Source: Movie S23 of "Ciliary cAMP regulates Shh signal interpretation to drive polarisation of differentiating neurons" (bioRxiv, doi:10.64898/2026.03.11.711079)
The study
The authors film newborn neurons in living slices of chick embryo spinal cord, cultured ex vivo, and test how Shh signalling through the primary cilium relates to neuron polarisation, the actin cytoskeleton and axon formation. GPR161 is a modulator of Shh signalling found in the cilium.

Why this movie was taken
It is the GPR161-knockdown condition, to be compared with a control neuron carrying a luciferase RNAi construct (another movie). Embryos were electroporated with RNAi constructs against GPR161, which also express RFP (magenta, marks transfected cells), and F-Tractin-GFP (green, labels filamentous actin); Neurogenin-2 was added to promote neuronal differentiation. Fluorescence stacks of 40 to 50 planes, 1.5 µm apart, were taken with a 40x objective; the methods state 5 min intervals for F-actin imaging. The first frame shows both colours, the last only green. The last frame's clock reads 12:10, probably hours:minutes; the first shows none. No scale is given for the movie.

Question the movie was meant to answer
In a differentiating neuron with GPR161 knocked down, where is F-actin found over time, and what protrusions, if any, does the cell form?

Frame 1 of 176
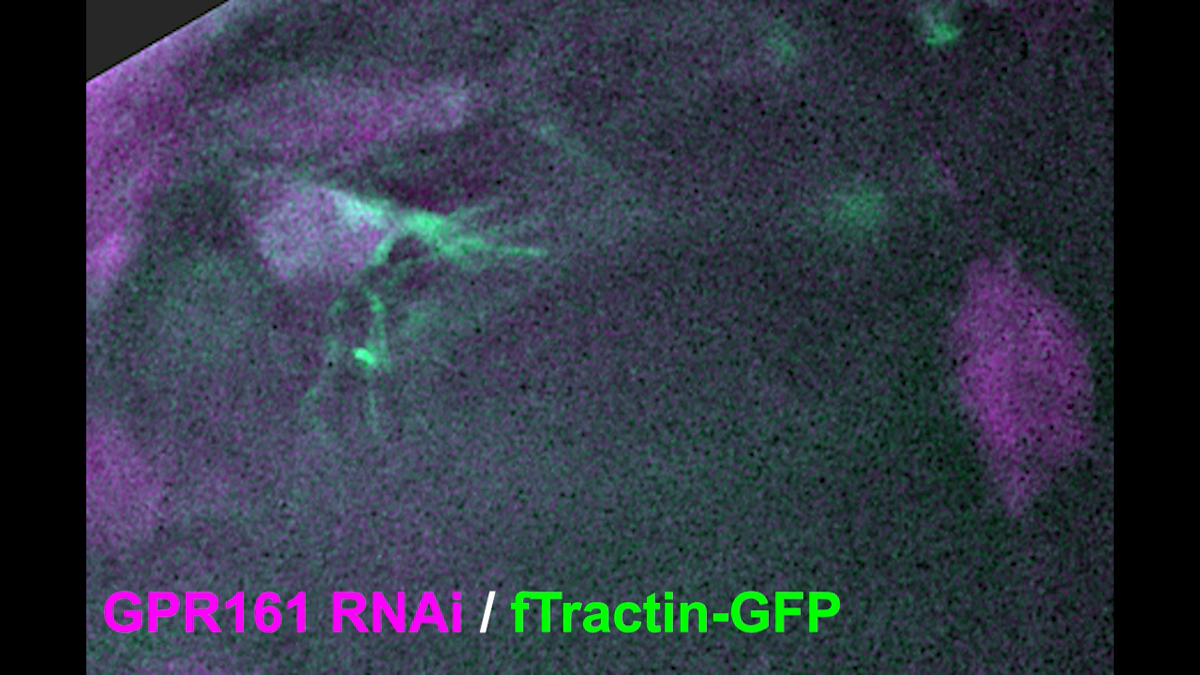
The system is a newborn neuron in living spinal cord tissue. After leaving the neuroepithelium, such a neuron must break symmetry and build one axon. Branched actin networks and bundles drive exploratory lamellipodia and filopodia, and in other neurons local actin dynamics also help determine where microtubules can enter and consolidate a process. From other work, GPR161 in the cilium keeps cAMP and PKA activity high, restraining Gli-dependent Shh signalling, and leaves the cilium when that pathway is activated (PMC7017137). In chick newborn neurons, GPR161 and Smo both enter the rebuilt cilium as Gli activity falls, and non-canonical Shh signalling then supports the axon (PMC7252506). Knockdown might therefore keep the neuron in the canonical mode, and the experiment asks whether this alters where actin assembles and which protrusions form.

At the start, the RFP-positive neuron carrying F-Tractin is already asymmetric. F-actin forms two similarly dense patches on one side: one inside the corner of the soma, and one just beyond it, in a stout process that splays into fine, filopodia-like spikes, one of them long and straight. A second, thinner arm branches near the process base and leads towards a strongly labelled spot with slender filaments, although its continuity with this cell is uncertain. The rest of the soma has much weaker signal. A nearby spindle-shaped RFP-positive cell shows little F-Tractin, probably because it expresses little reporter. The neuron is thus probably protruding actively, but one frame cannot show whether either process is a nascent axon, or whether knockdown caused this pattern.

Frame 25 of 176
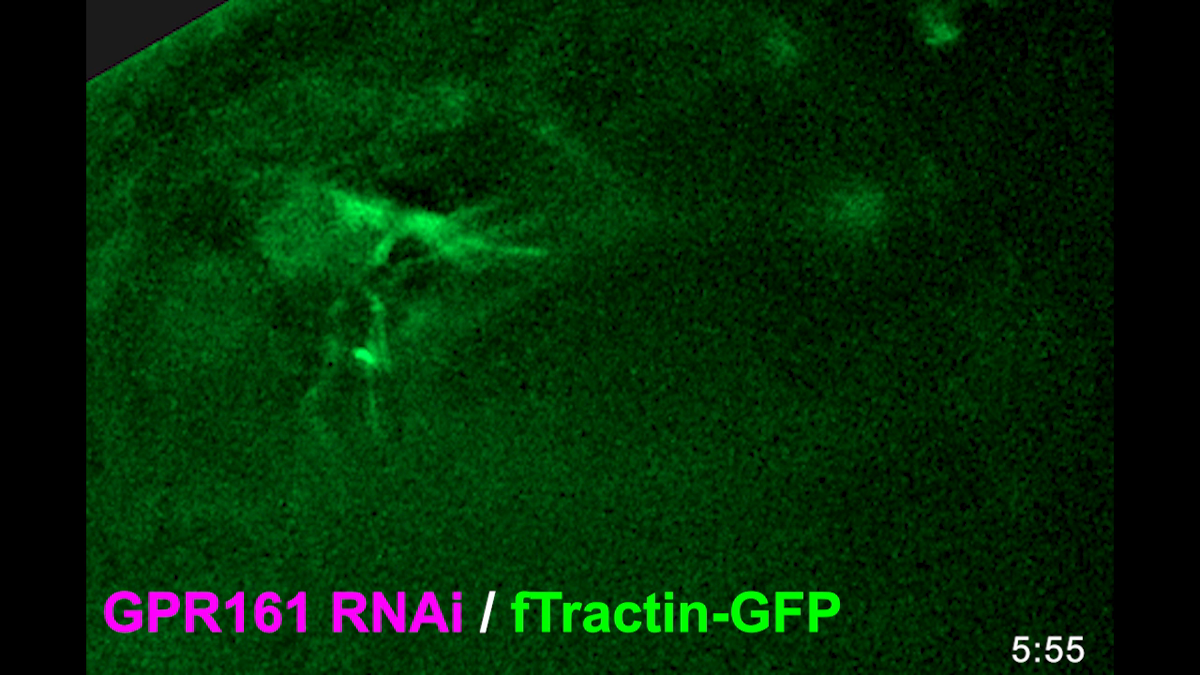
The neuron is seen at the same moment as before, now with F-Tractin alone, so nothing can be said yet about growth, retraction or stability. The clock has moved from 5:50 to 5:55, but even the random background noise repeats, which means this is the same F-actin image without the RFP overlay. The disappearance of RFP does not mean that the neighbouring cells lost the knockdown marker.

Without the overlay, the polarity of the F-actin is clearer. One dense patch lies inside the corner of the soma and a second fills the base of the splayed process, while the rest of the soma shows only weak, diffuse signal. F-actin therefore gathers within the cell body as well as in the protrusion it faces, which would fit local nucleation at the soma edge feeding the process, though a single time point cannot show the order. Continuity between the thinner arm and the bright spot remains uncertain, and it is too early to call either process an axon.

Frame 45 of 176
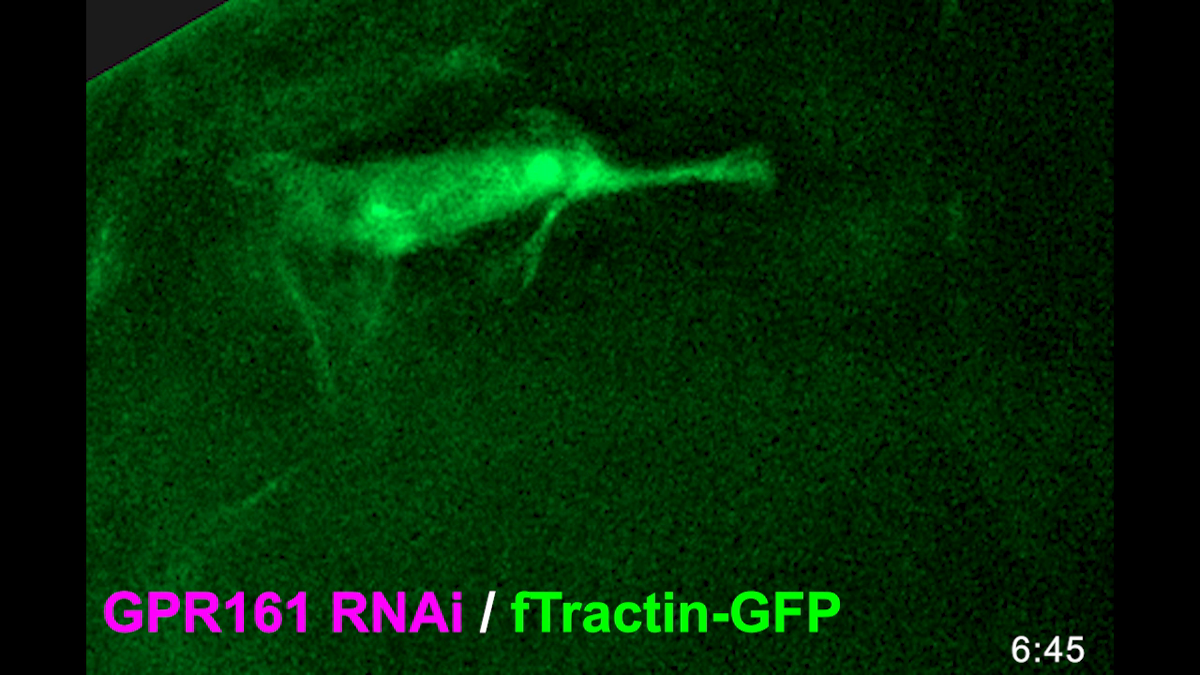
Over 50 minutes the neuron has condensed its exploratory fan into one dominant protrusion, and its cell body is now lengthening into it. The filopodia-like spikes first swing and re-form. By 6:20 one thick, F-actin-rich process prevails, with a dense F-actin focus at its base. It extends further, and from 6:35 the soma stretches along it, leaving a narrower process with a slightly splayed tip, an F-actin focus just behind its neck and a side branch.

In other migrating neurons, actomyosin ahead of the nucleus helps pull the soma forward; this sequence suggests similar translocation, though neither nucleus nor myosin is labelled and a focus shift could add to the soma's brightening. The process may therefore be a leading process rather than an axon.

The thinner arm does appear to join this soma, resolving the earlier doubt; its bright spot disperses by 6:20. Thin processes on that side persist but are fainter by 6:45. Without the control, none of this can be attributed to GPR161 loss.

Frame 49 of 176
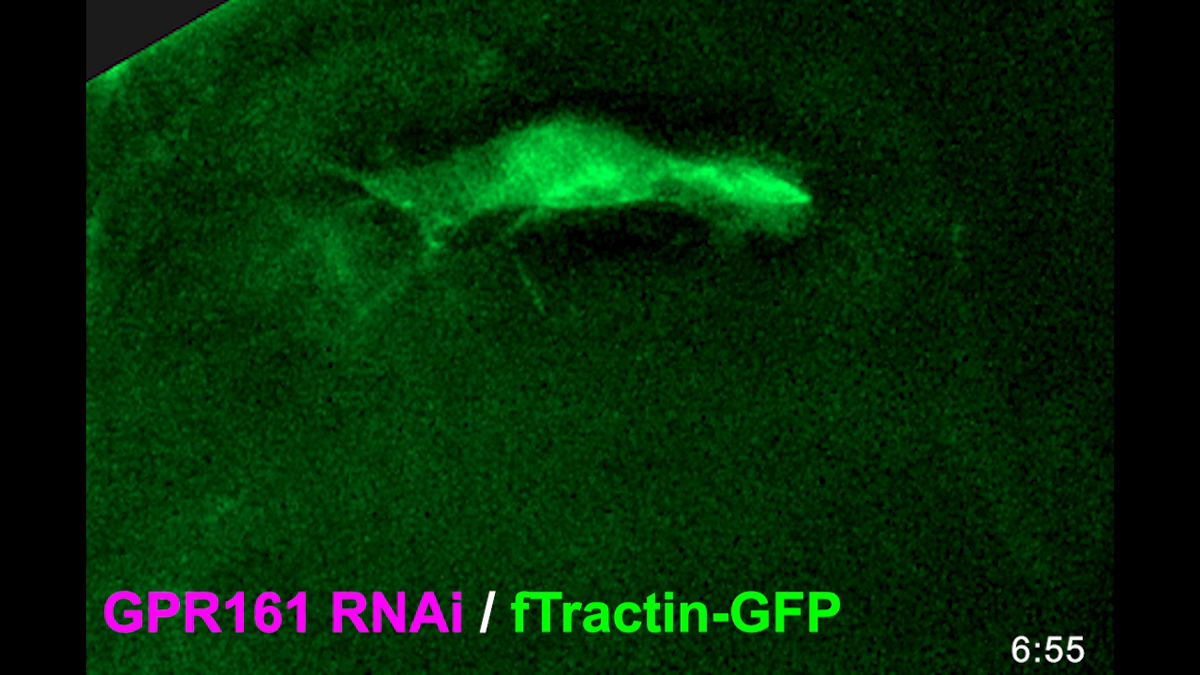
The neuron is moving its cell body forward into the dominant process, which strengthens the earlier translocation reading. Within ten minutes its rear narrows and pulls in, and the widest part of the soma shifts forward, while the process tip advances less and the process shortens and thickens. The side branch, which left the cell just behind the neck, stays nearly in place and now lies beside the soma, as if the cell body had slid past it. A faint fixed structure ahead of the cell does not move, arguing against tissue drift.

F-actin moves with this change: the focus behind the neck spreads into the process base by 6:50, and by 6:55 F-actin is strong along the distal process to its pointed tip. The rear focus sharpens at a branching attachment, then fades, leaving thin, probably adhesive, trailing fibres. Rear contraction, forward traction or both could drive this; without myosin or nuclear markers they cannot be separated. The process is behaving more like a leading process than an axon.

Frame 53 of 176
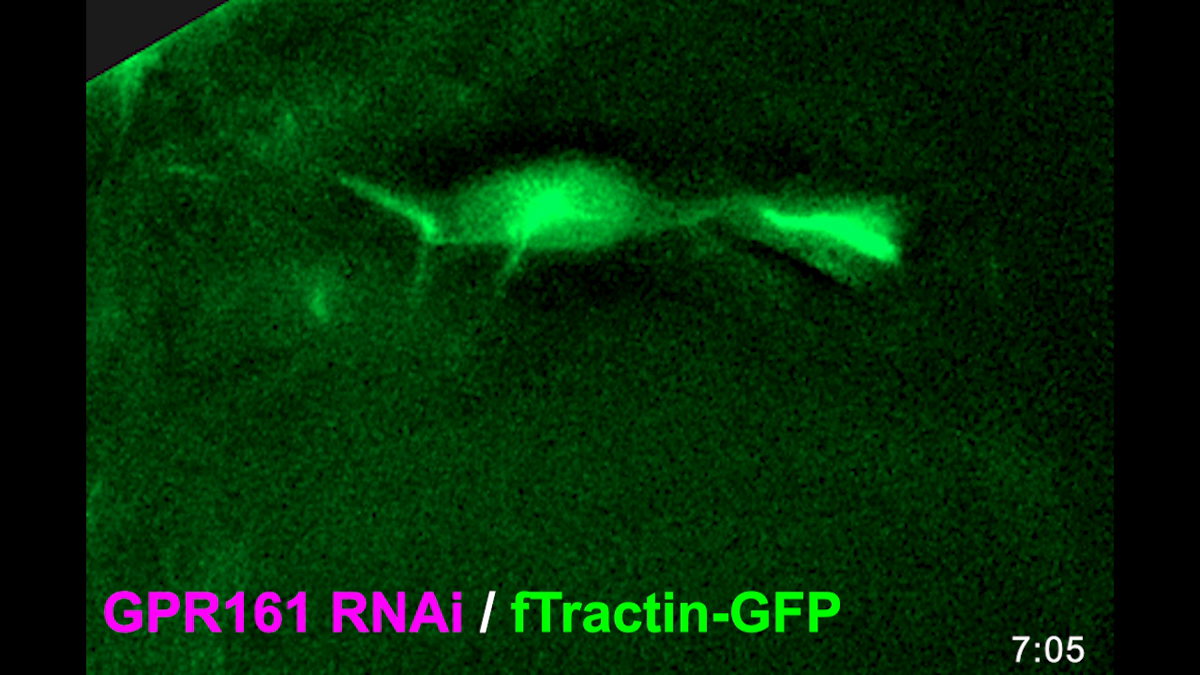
The neuron now separates into a compact soma and an F-actin-rich, growth cone-like end joined by a thin shaft. The process tip advances mainly by 7:00, while F-actin condenses into a dense wedge behind a broadening, fan-like end. By 7:05 the tip has gained little more, but the soma has rounded up and its front has drawn back, leaving a longer shaft with little F-actin. The faint structure ahead also shifts, so part of the tip's advance is tissue drift; the growing soma-to-tip distance is not.

Distal actin assembly probably drove the extension, with cortical tension rounding the soma, though neither is measured here. A second F-actin focus tightens in the soma beside a side branch, and the rear gathers to one attachment point. A fine branch at the neck appears at 7:00 and is lost by 7:05.

The forward soma movement did not continue, so my preference for a leading process over an axon was premature: this could be a nascent axon, or an extension phase between soma movements.

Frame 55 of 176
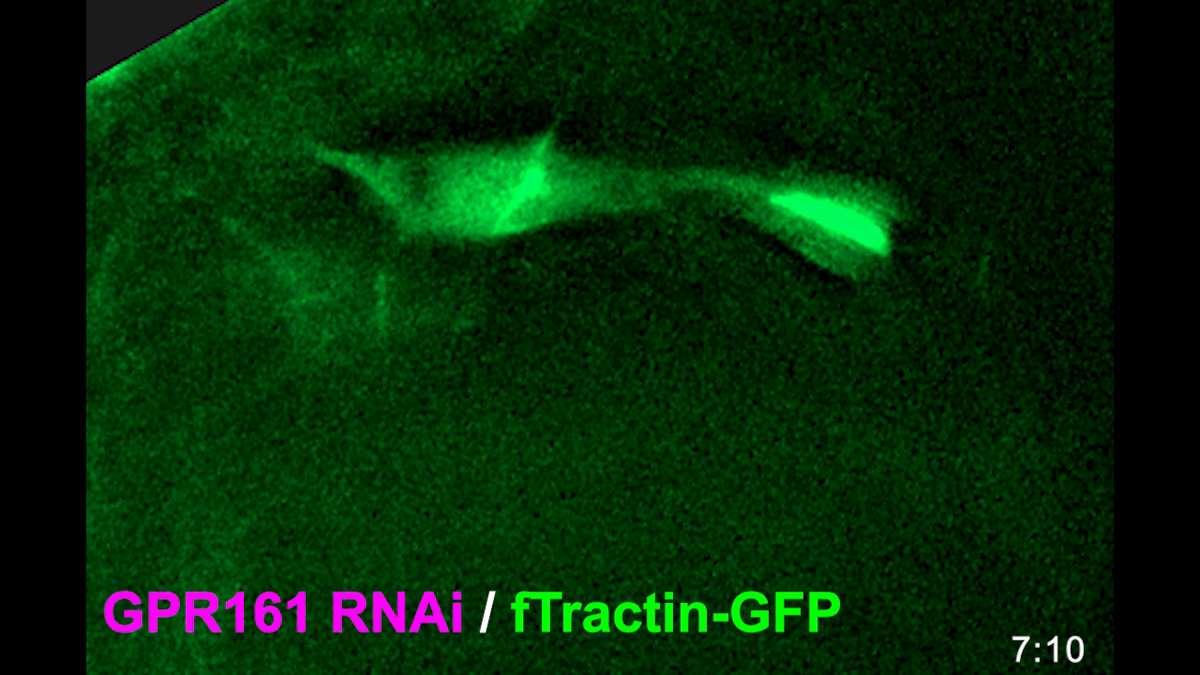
The neuron's soma moves back from its growth cone-like end, so the shaft between them lengthens while the tip stays put. In five minutes the widest part of the soma shifts rearward, well beyond the small backward shift of the faint structure ahead, and its rounded front becomes a gradual taper. The distal F-actin wedge remains dense, shorter and thicker within its fan. This suggests the tip is holding its ground, perhaps through adhesion, while rear tension pulls the soma. The separation thus comes from soma retreat, not axon-like tip advance, and continued retreat further weakens the translocation reading.

The somal F-actin focus has become an oblique band across the front of the soma. The side branch is gone, and a short spike now projects from the opposite flank at the band's other end. The band may be a contractile cable, or a branch swung across the cell surface; a flattened view cannot separate these. At the rear, the bright attachment focus has dispersed and the soma broadens into a single tapering process.

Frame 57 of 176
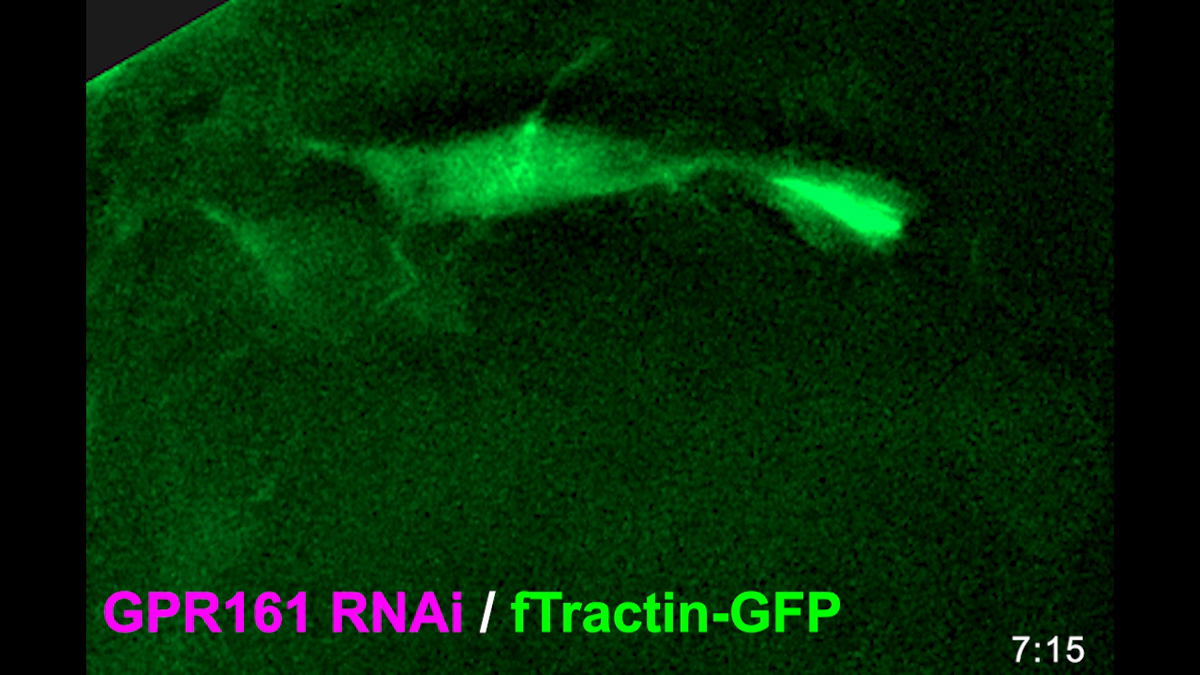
The neuron dismantles the F-actin band across its soma and sends a long, thin filopodium-like process from the flank where the short spike stood. Only diffuse F-actin remains in the band's place, with a small focus at the filopodium's base. The soma did not pinch there as the band dispersed, which weakens the contractile-cable reading; the band was more likely a transient bundle or overlying branch associated with this protrusion.

At the distal end, the dense F-actin wedge persists, but its fan narrows as one lobe draws in, and the tip advances modestly while the faint structure ahead drifts backward. This suggests focused forward growth rather than the mere holding of ground seen before. The soma's retreat has paused: its front fills out and tapers into the shaft, where tiny side spurs appear, while its rear narrows into the trailing process. Soma and tip thus seem to alternate their movements, which still fits either a leading process or a nascent axon.

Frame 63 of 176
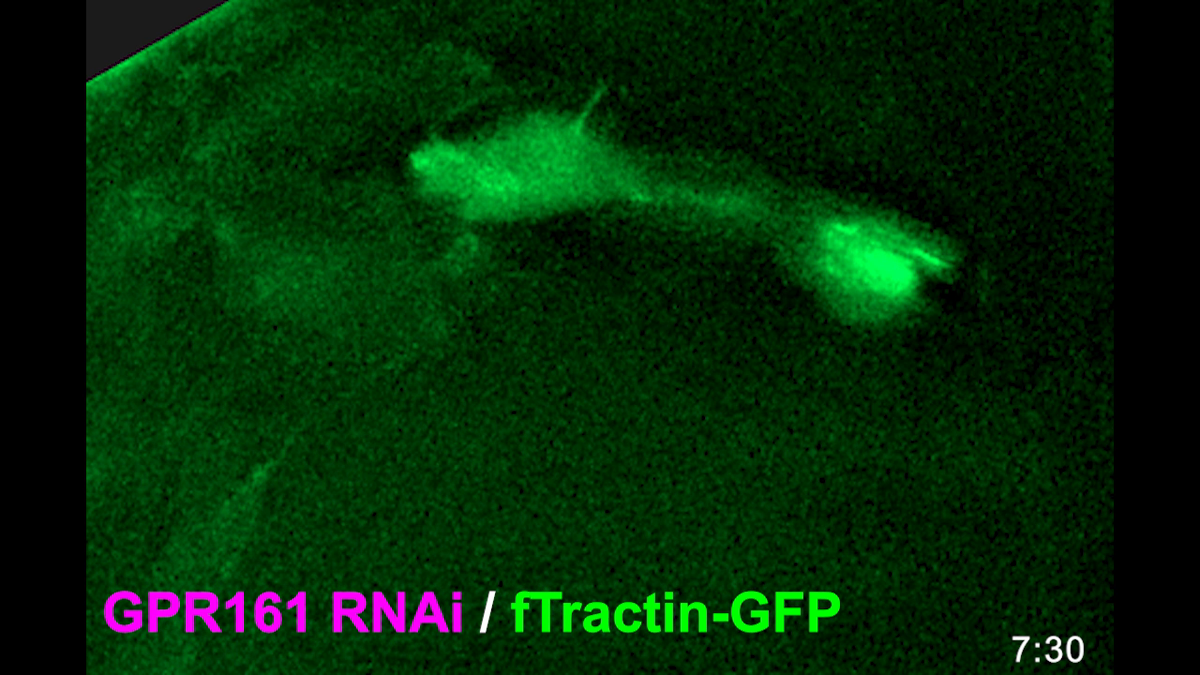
The neuron is giving up its trailing attachments while its growth cone-like end spreads and advances. At 7:20 the rear still holds on through its upper process and a thin fibre running from an F-actin focus at the lower corner. The fibre is gone by 7:25, and by 7:30 the upper process has shortened to a blunt, F-actin-rich stump. This looks like adhesion release followed by retraction, probably contractile.

The front of the soma does not follow: the cell body compacts from behind while the shaft lengthens. The tip's net gain exceeds the drift of the faint structure ahead, so elongation now comes from tip advance rather than soma retreat. This modestly favours a nascent axon, though a leading process before translocation remains possible.

Distally, the F-actin wedge rounds into a broader cone, dimmer by 7:30, partly perhaps through defocus, with a sharp bundle projecting from its leading edge. The long flank filopodium disappears by 7:25, while a second spike nearer the neck, present from 7:20, persists, so lateral exploration continues by replacement.

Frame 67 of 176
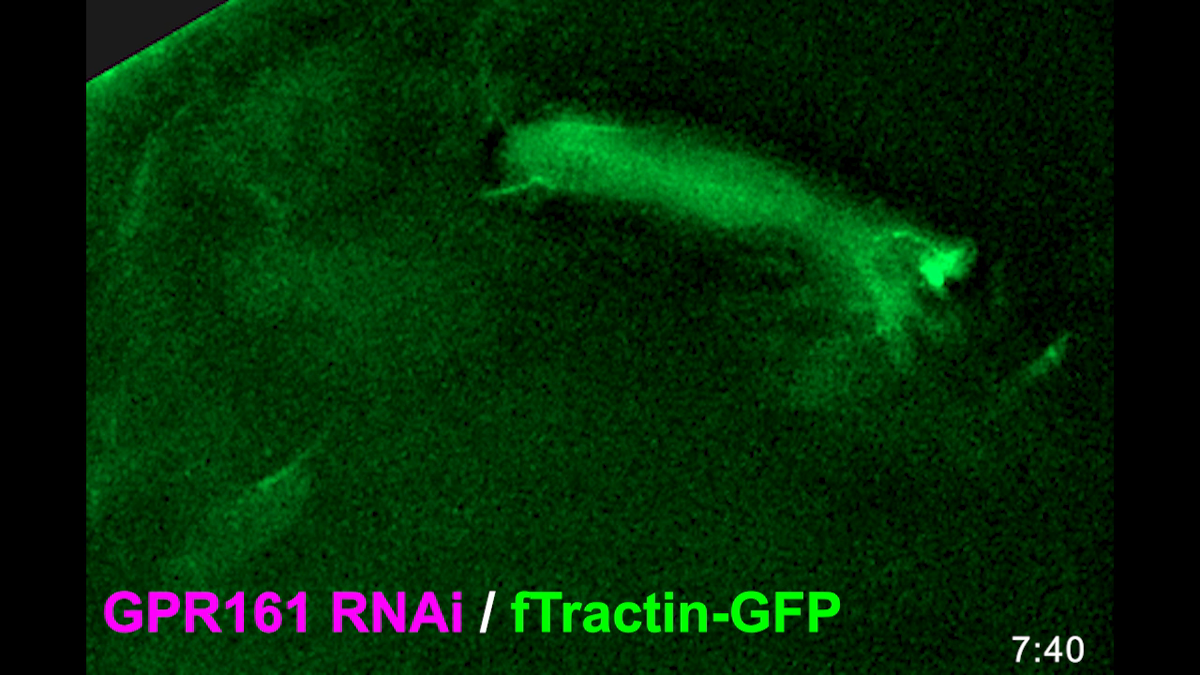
The neuron's rear lets go and its cell body pours forward into the shaft, reviving the translocation reading; my lean towards a nascent axon now looks premature. By 7:35 the blunt rear stump has become a forked F-actin focus, and the soma lengthens along the shaft. By 7:40 the rear has jumped forward, leaving thin, probably adhesive, fibres, and soma and shaft form one nearly uniform cylinder. The tip barely advances, so the cell shortens overall. A faint neighbouring cell also shifts slightly, but far less than this rear. Rear contraction against an anchored front would explain this, though without nuclear and myosin markers, cytoplasmic flow and nuclear movement cannot be distinguished.

Distally, the broad F-actin wedge breaks up: a compact focus remains at the tip while a dimmer, splayed arm diverges to one side, suggesting that the leading end is forking. The flank spike disappears by 7:40. A separate F-actin fragment ahead, visible from 7:35, has no traceable link to this neuron.

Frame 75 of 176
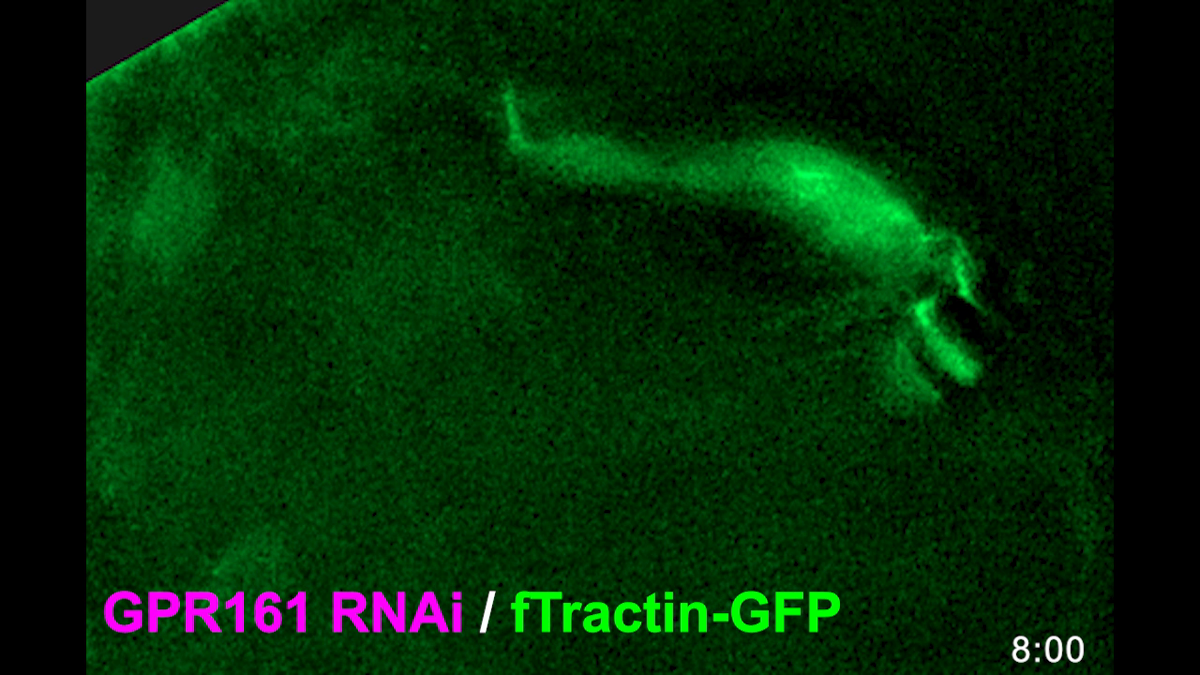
The neuron moves its cell body forward through the former shaft while its rear end stays attached, so it draws out a trailing process. The uniform cylinder of 7:40 thins behind by 7:45, and by 7:55 a compact soma sits just behind the leading end. The rear tip hardly moves, so my earlier statement that the rear let go was too strong: part of it remains anchored, with its spikes changing between a fork and a single prong. This is the strongest evidence yet for translocation, although a trailing process can itself become an axon in other neurons.

An F-actin streak marks the soma-trailing process junction at 7:45, stays roughly in place as the soma passes, then fades; it may be part of rear contraction, but myosin is unlabelled.

In front, the F-actin focus becomes a thick bar, while the splayed arm thins and throws out filopodia at 7:50. By 8:00 the leading end comprises several separate prongs bending towards that arm's side, suggesting active steering.

